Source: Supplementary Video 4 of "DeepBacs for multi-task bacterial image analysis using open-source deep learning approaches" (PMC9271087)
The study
The authors train open-source deep-learning networks on microscopy images of bacteria and test them on tasks such as segmentation, object detection, denoising and artificial labelling.

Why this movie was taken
It is an example of segmenting and tracking single cells over time. Live E. coli (MG1655) from an overnight, stationary-phase culture in LB were immobilised under an agarose pad and imaged in bright field, with no fluorescent label, using a 100x oil objective and an extra 1.5x tube lens (106 nm pixels). Left panel: the bright-field image. Right panel, labelled "StarDist + TrackMate": the same field with cell outlines found by a trained StarDist model and linked over time with TrackMate. Outline colours mark lineages (track identity), not a biological signal; the small marks inside cells are not explained. One frame every 2 min; the printed clock runs from 0 to 38 min. Scale bar 5 µm.

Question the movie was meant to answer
What, if anything, happens to the size and shape of individual cells after they are moved from the stationary culture to the pad, and can each cell be outlined and followed throughout?

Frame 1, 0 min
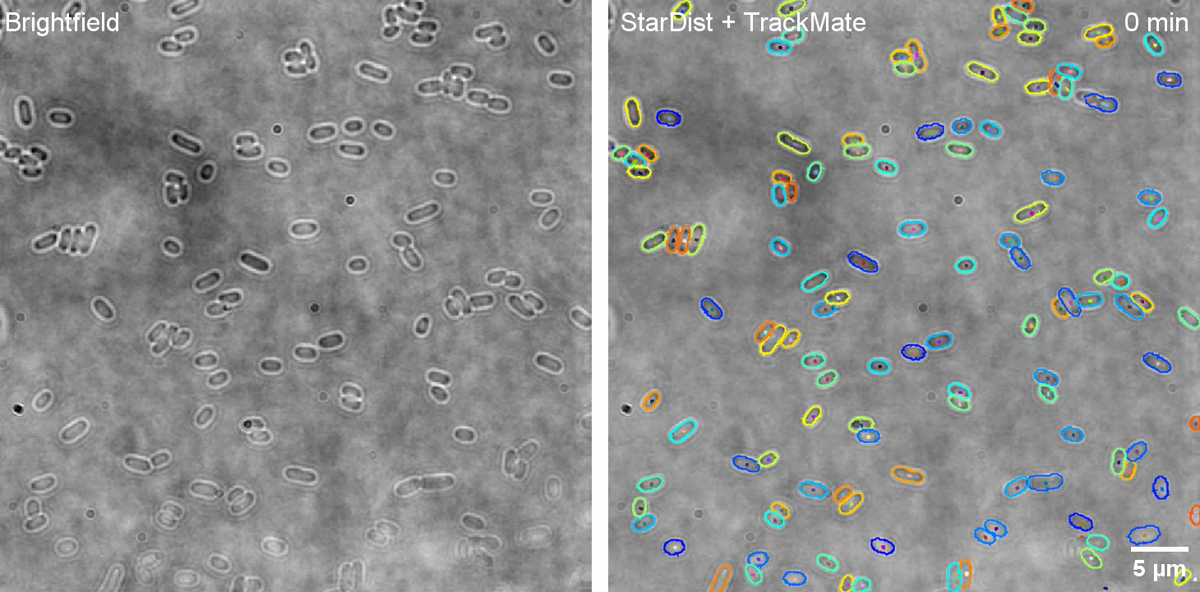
These E. coli are short, separate rods, as expected of a population that has stopped growing after exhausting its LB. Most are roughly 1.5 to 3 µm long, including their bright rims, with few obvious mid-cell constrictions. Some lie alone and others touch side by side or end to end, but one frame cannot show whether neighbours are sisters or simply settled together.

Each cell is a cytoplasm under turgor, held in shape by a peptidoglycan wall between two membranes. In growing E. coli, MreB-guided synthesis inserts new wall along the sides, so the rod lengthens at nearly constant width until FtsZ organises a septum at mid-cell. On entry into stationary phase, cells typically divide without matching growth, cut back ribosome production and switch on RpoS-dependent stress programmes, which leaves them small.

The pad holds the cells in place while the movie asks whether they leave that state. If fresh nutrients are available, which the background does not specify, they should pass through a lag while rebuilding ribosomes, then elongate, perhaps at different times in different cells. An osmotic response to the transfer would instead change cell volume within seconds to minutes. The outlines give each cell a starting size, less reliably for the blurred, out-of-focus ones.

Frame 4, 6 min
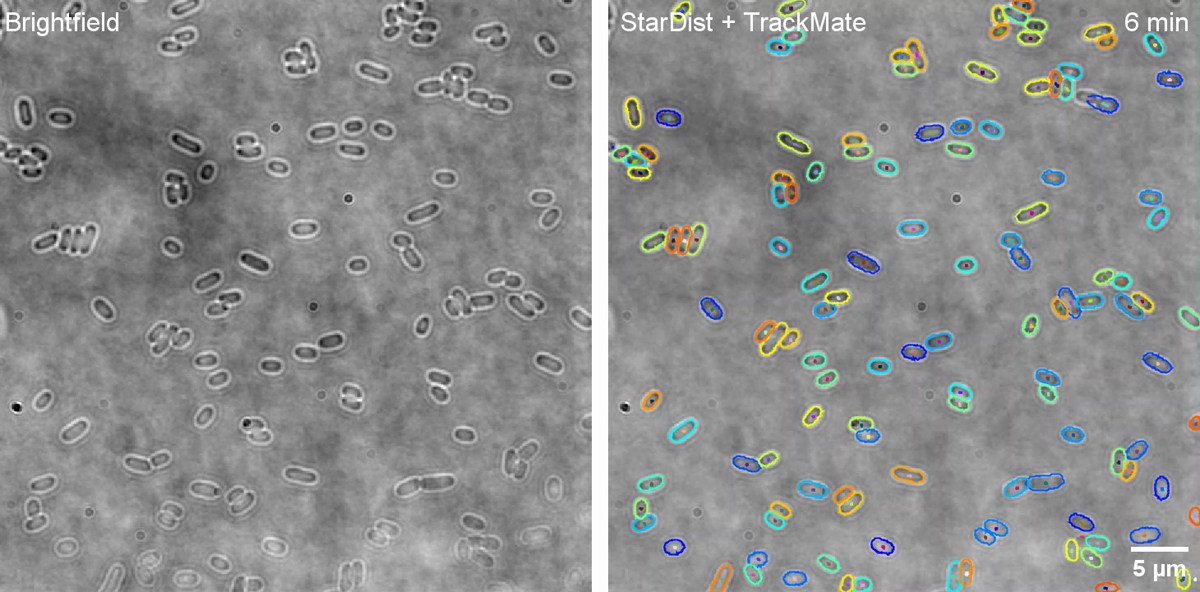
The cells are still in the arrested state they arrived in: over these 6 min no rod lengthens measurably, constricts or divides, and touching neighbours keep their arrangement. Isolated rods typically gain less than 0.03 µm in length beyond any change in apparent width. That rules out immediate full-speed growth, because a 1.7 µm cell body doubling every 20 min, typical of E. coli in rich LB at 37 °C, would have gained about 0.4 µm. The temperature and pad nutrients are not given, so much slower elongation could still be hidden.

The steady sizes also argue against a large osmotic swelling or shrinkage during this interval, though a response within seconds of transfer could have finished before recording began. The cells could be in lag, rebuilding ribosomes and metabolism without adding measurable wall, or simply lack nutrients; bright field cannot yet separate these. Outlines that jump in touching pairs, or appear on blurred cells, reflect uncertain detection, since the same bodies lie beneath them; some blurred cells are only coming into focus.

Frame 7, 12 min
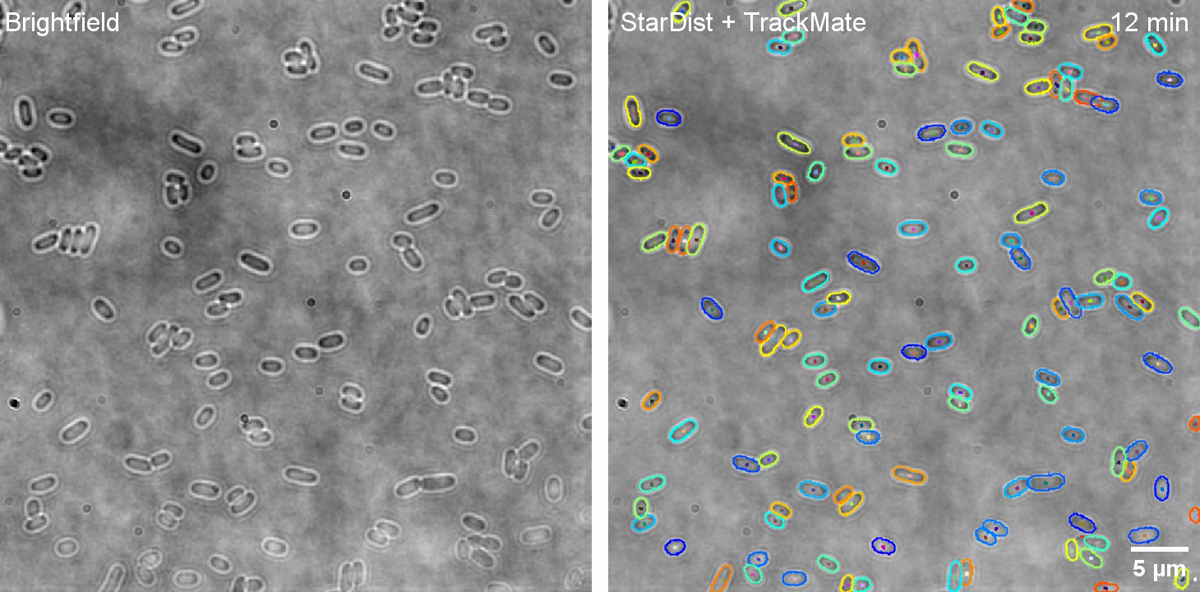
Elongation is at most just starting 12 min into the recording: the isolated rods keep their rounded ends, none develops a new constriction, and the typical cell is only about 0.02 µm longer, roughly 1%. That is too little to see by eye and near the limit of measurement, although more rods have gained length than lost it. A 1.7 µm body doubling every 20 min would by now have added about 0.9 µm, and even an hourly doubling about 0.26 µm, so both are excluded.

The packed side-by-side cells largely hold their places, with no sliding or buckling like that of fast-growing neighbours on agarose. Near the top right, an end-to-end pair gains a second outline, but the bright-field image already showed two bodies there, so the software has resolved existing cells rather than caught a division.

Lag remains plausible. In other work, MG1655 from a 12 h culture began growing at once on LB agarose at 37 °C but needed about an hour to reach full speed, and older cultures contained more delayed and non-growing cells (PMC8858994). Starvation or dormancy would look much the same at this point.

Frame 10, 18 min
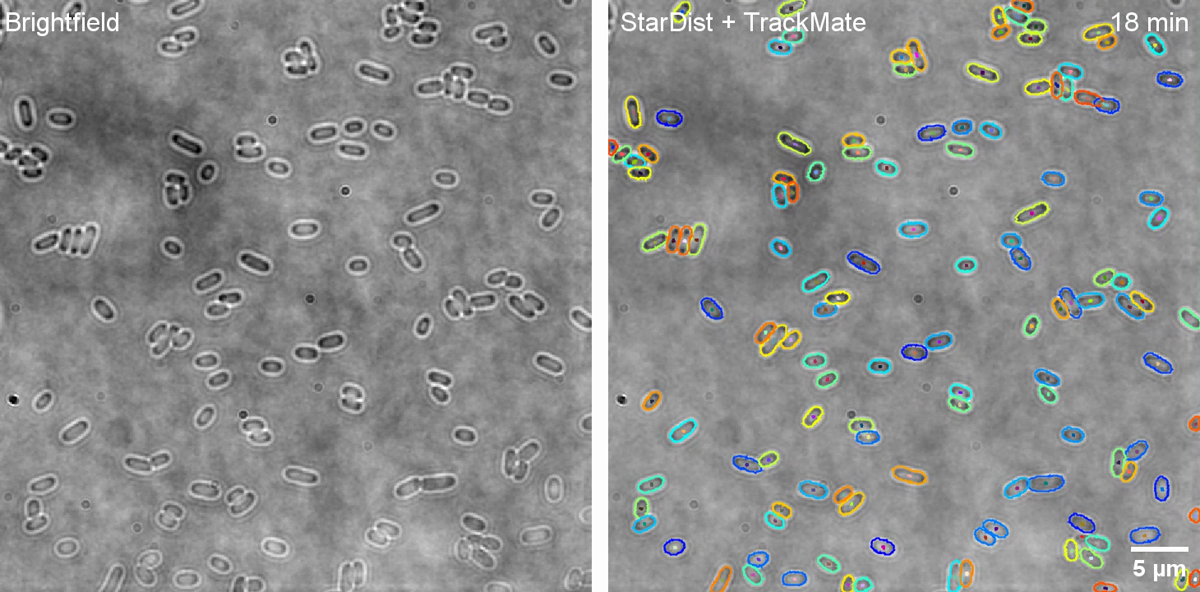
The cells are leaving arrest: by 18 min most isolated rods have begun to elongate, too little to notice at a glance but consistently. Of 24 measured cells, 21 are longer than at the start by more than any change in apparent width; the typical gain is about 0.06 µm, or 3% of body length, and one of the longest rods has gained nearly 0.2 µm. No new constriction forms and touching cells keep their neighbours.

Length rising ahead of width is what new wall inserted along the sides would produce, probably through MreB-guided synthesis, although no label reports it here. Apparent width also creeps up slightly, but the focus is sharpening, so real widening cannot be judged. An osmotic response would be expected within seconds to minutes, so a delayed onset fits resumed growth better. The gains vary between cells, as expected of uneven exit from lag, but cells with the smallest gains may simply lie within measurement error.

The walls hold, with no rounding, bulging or visible lysis. Outlines gained or altered at the field edge and in crowded groups are segmentation changes, since each falls on a body already there.

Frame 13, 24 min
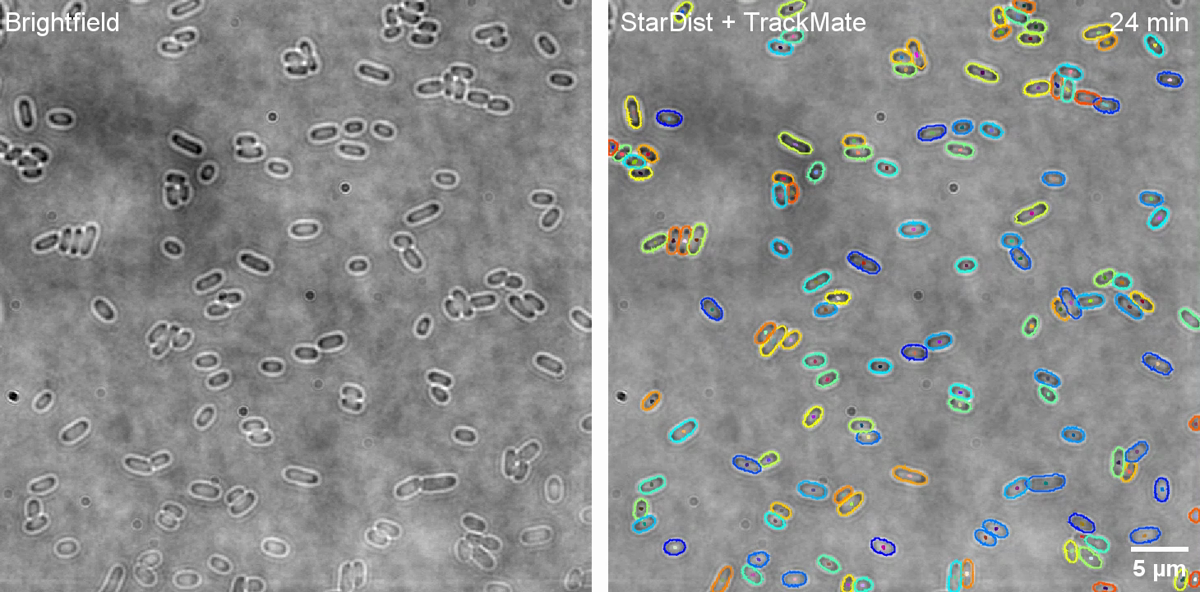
Elongation continues slowly at 24 min, without division. Nearly all measured rods are now longer than at the start; the typical gain beyond any change in apparent width is about 0.08 µm, or 5% of body length. Growth shows inside a group as well: in the three parallel rods with a fourth touching their side, the dark spots near opposite poles of individual rods have moved slightly apart. Since 12 min the typical rate corresponds to a doubling in roughly four hours, far below rich-medium growth, though it may still be rising. Cells that lengthen like this are metabolically active, so starvation or death no longer describes most of them.

The absence of division adds something separate. Stationary-phase E. coli can divide without growing if they have already replicated their chromosomes, but no cell here develops a septum and no touching pair separates. Probably most finished such reductive divisions in the overnight culture, and wall extension along the sides has restarted before FtsZ-driven constriction. In other work, too, almost no division occurs in the first hour after stationary cells meet fresh LB (PMC8858994).

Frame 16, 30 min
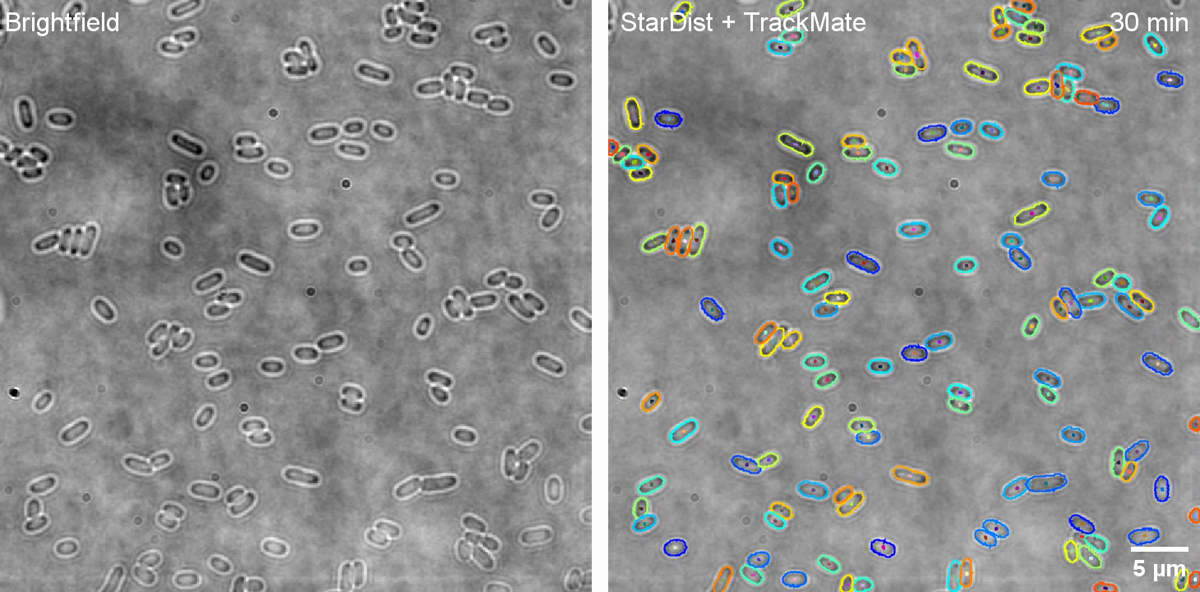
The cells are growing and beginning to press on one another at 30 min. All 24 measured rods are longer than at the start, typically by about 0.12 µm, or 7% of body length. A long rod and its oval neighbour, separated at the start, now meet, and in a crowded group at the field edge the outermost rod has turned by about 10° from its first orientation. Elongating cells on agarose commonly push neighbours aside, so growth probably drives both changes. No septum forms.

The gain argues against a drying pad. Rising external osmolarity would draw water out, lower turgor and gradually shrink the cells or pull the cytoplasm from the poles, and neither is seen. Plain swelling also fits poorly, because the change comes long after transfer and builds up steadily. More probably turgor is stretching a wall that is being enlarged along its sides by new synthesis. The pad, or nutrients carried over with the cells, must be supplying enough to build some cell mass, or stored reserves are being spent; the movie cannot say which.

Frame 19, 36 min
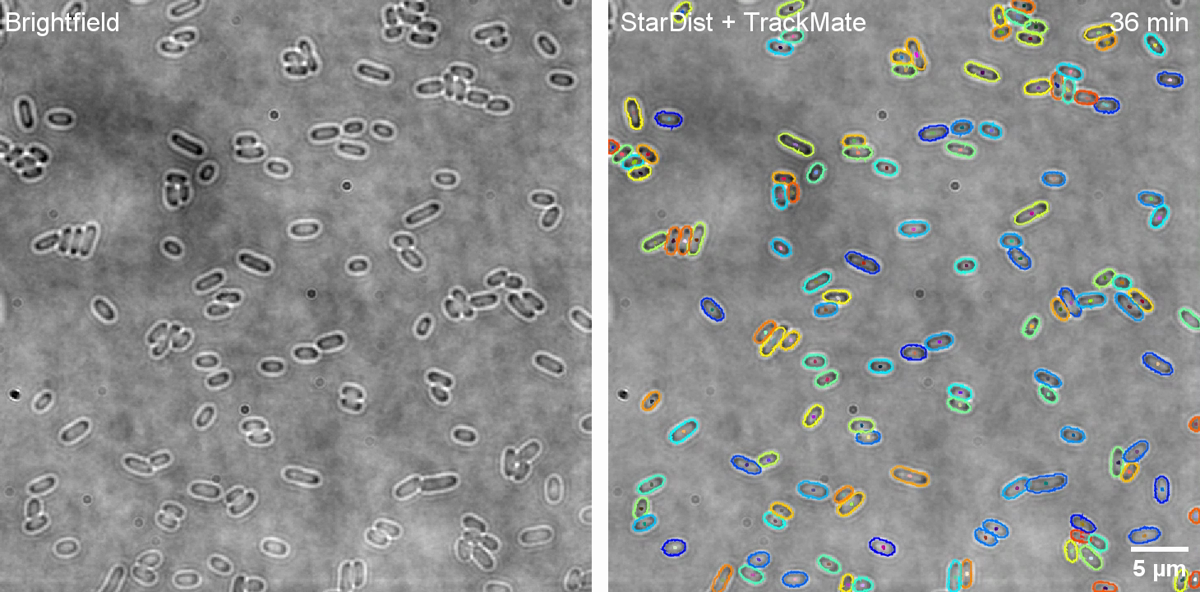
Elongation has gathered pace by 36 min. The typical isolated rod is about 0.16 µm longer than at the start beyond any change in apparent width, roughly 9% of its body, and the longest rods have gained about 0.25 to 0.4 µm. Longer cells gain more, as expected if new wall is inserted along the whole side in proportion to its length. In the parallel rods, the polar dark spots have moved further apart, and the outer rod of the crowded edge group keeps turning as its neighbours lengthen. No septum or separating pair appears.

The cells are therefore moving out of stationary physiology, in a lag marked by acceleration rather than complete inactivity. Probably ribosomes and wall synthesis are being restored gradually. Because every measured rod has lengthened, dead or wholly dormant cells must be uncommon among the isolated ones; packed and blurred cells are harder to judge. Most cells can be outlined and followed because they stay nearly in place. The extra outline in the lower-right cluster falls on a body already present in bright field, which came into better focus, so it is not a birth.

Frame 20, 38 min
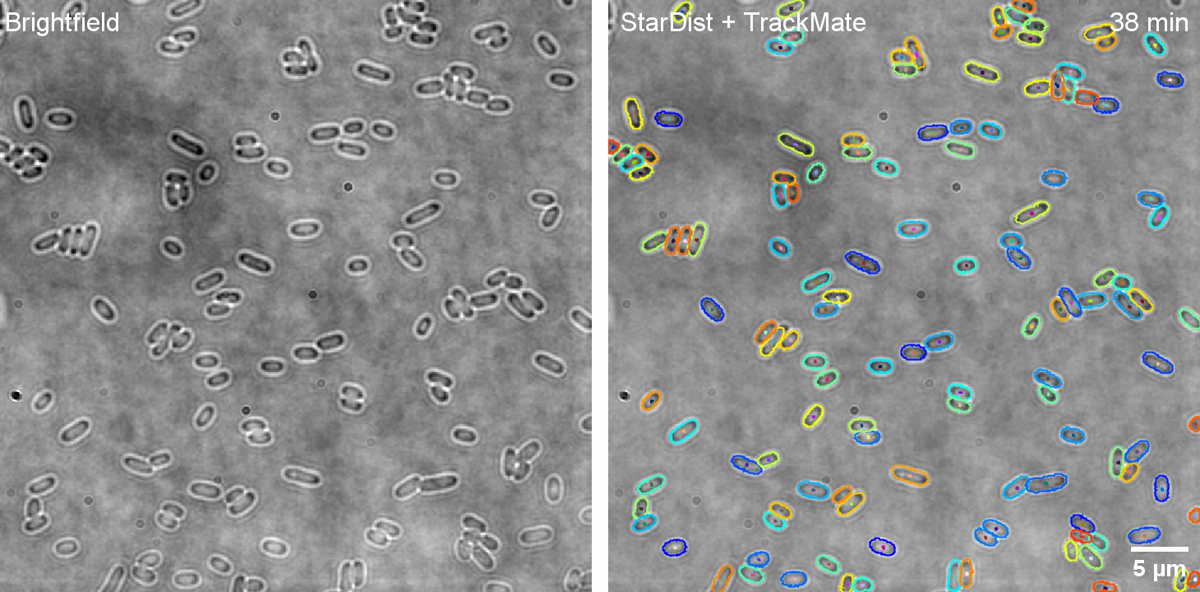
The cells end the recording elongating but undivided. The typical isolated rod is about 0.18 µm longer than at the start beyond any change in apparent width, roughly 10% of its body, with individuals ranging from about 3% to 16%. Two minutes add little length, but in the crowded edge group the middle and outer rods tilt visibly further; the outer one is now about 20° from its first orientation, probably because its lengthening neighbours push it.

The typical elongation rate since 26 min corresponds to a doubling in two to three hours, faster than before but still well below rich-medium growth. Rods keep their shape with no visible constriction, so side-wall extension has probably resumed ahead of septation. Apparent width rises by about 0.1 µm at most over the movie, but focus sharpens too, so real widening remains unproved. Longer imaging on a pad of known nutrients would show whether growth keeps accelerating and when division follows.

Because no division is seen, the tracks follow individual cells, while touching neighbours cannot be assigned as sisters.

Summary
Stationary-phase E. coli are small because, in other work, they keep dividing for a while as growth fails. To grow again they rebuild ribosomes and metabolism, insert wall along the sides under MreB guidance and, once long enough, divide through an FtsZ-organised septum. The movie shows the start of this return: slow elongation without division. At 0 min the population consists of short rods and near-ovals, alone or in touching groups. Length barely changes for about the first 10 min. By 18 min most isolated rods are slightly longer (typically 3%), by 30 min all the measured ones are (7%), and by 38 min the typical rod has gained about 0.18 µm, or 10% of its body, beyond any change in apparent width. The rate rises, reaching a doubling of two to three hours in the last 12 min. Longer rods gain more, gaps between some neighbours close, and rods in one crowded group turn by up to about 20°, probably pushed by their neighbours. No cell visibly constricts, divides or lyses. This resembles other work in which MG1655 from a 12 h culture accelerated for about an hour on LB agarose at 37 °C (PMC8858994), but more slowly; temperature, nutrients or culture age could explain the difference.

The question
Individual cells lengthen by about 3 to 16% from 0 to 38 min and keep their rod shape. The change is too small to notice between neighbouring frames but clear when the first and last are compared. Apparent width rises by about 0.1 µm at most, and sharpening focus could produce that, so real widening is unresolved. Any response before recording is missed. The tracking part is answered partly. Most isolated cells are outlined throughout, but an end-to-end pair near the upper right shares one outline at 0 min and has two by 12 min, and a lower-right cluster gains another at 32 min. These are not births. The frames do not show what feeds the growth or when division would follow.

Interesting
Cell length varies about twofold, from near-ovals to long rods, and persists as the cells grow. It could reflect uneven final divisions or unfinished ones in the longest cells. I am confident of the variation, unsure of its cause, and tilt may shorten some cells. DNA and membrane stains would show chromosome number and hidden septa.

Several rods look darker inside than their neighbours, sometimes more so toward the poles, through 38 min. At least one of the darkest lengthens by more than a tenth, so death is an unlikely explanation for it. Denser cytoplasm, polar glycogen or aggregates, or simply height in the focal plane could do it. In other work, cells with large polar aggregates delayed regrowth (PMC8858994), so quantitative phase imaging with an aggregate marker would help.

Some cells lie in side-by-side groups, including three parallel rods with a fourth touching them, at 0 min. Adhesion, for example through antigen 43, or capillary packing during mounting could align them, as could earlier divisions. The grouping is clear, its origin a guess. Imaging the liquid culture, mixing differently labelled strains and testing a *flu* (antigen 43) mutant would distinguish these.

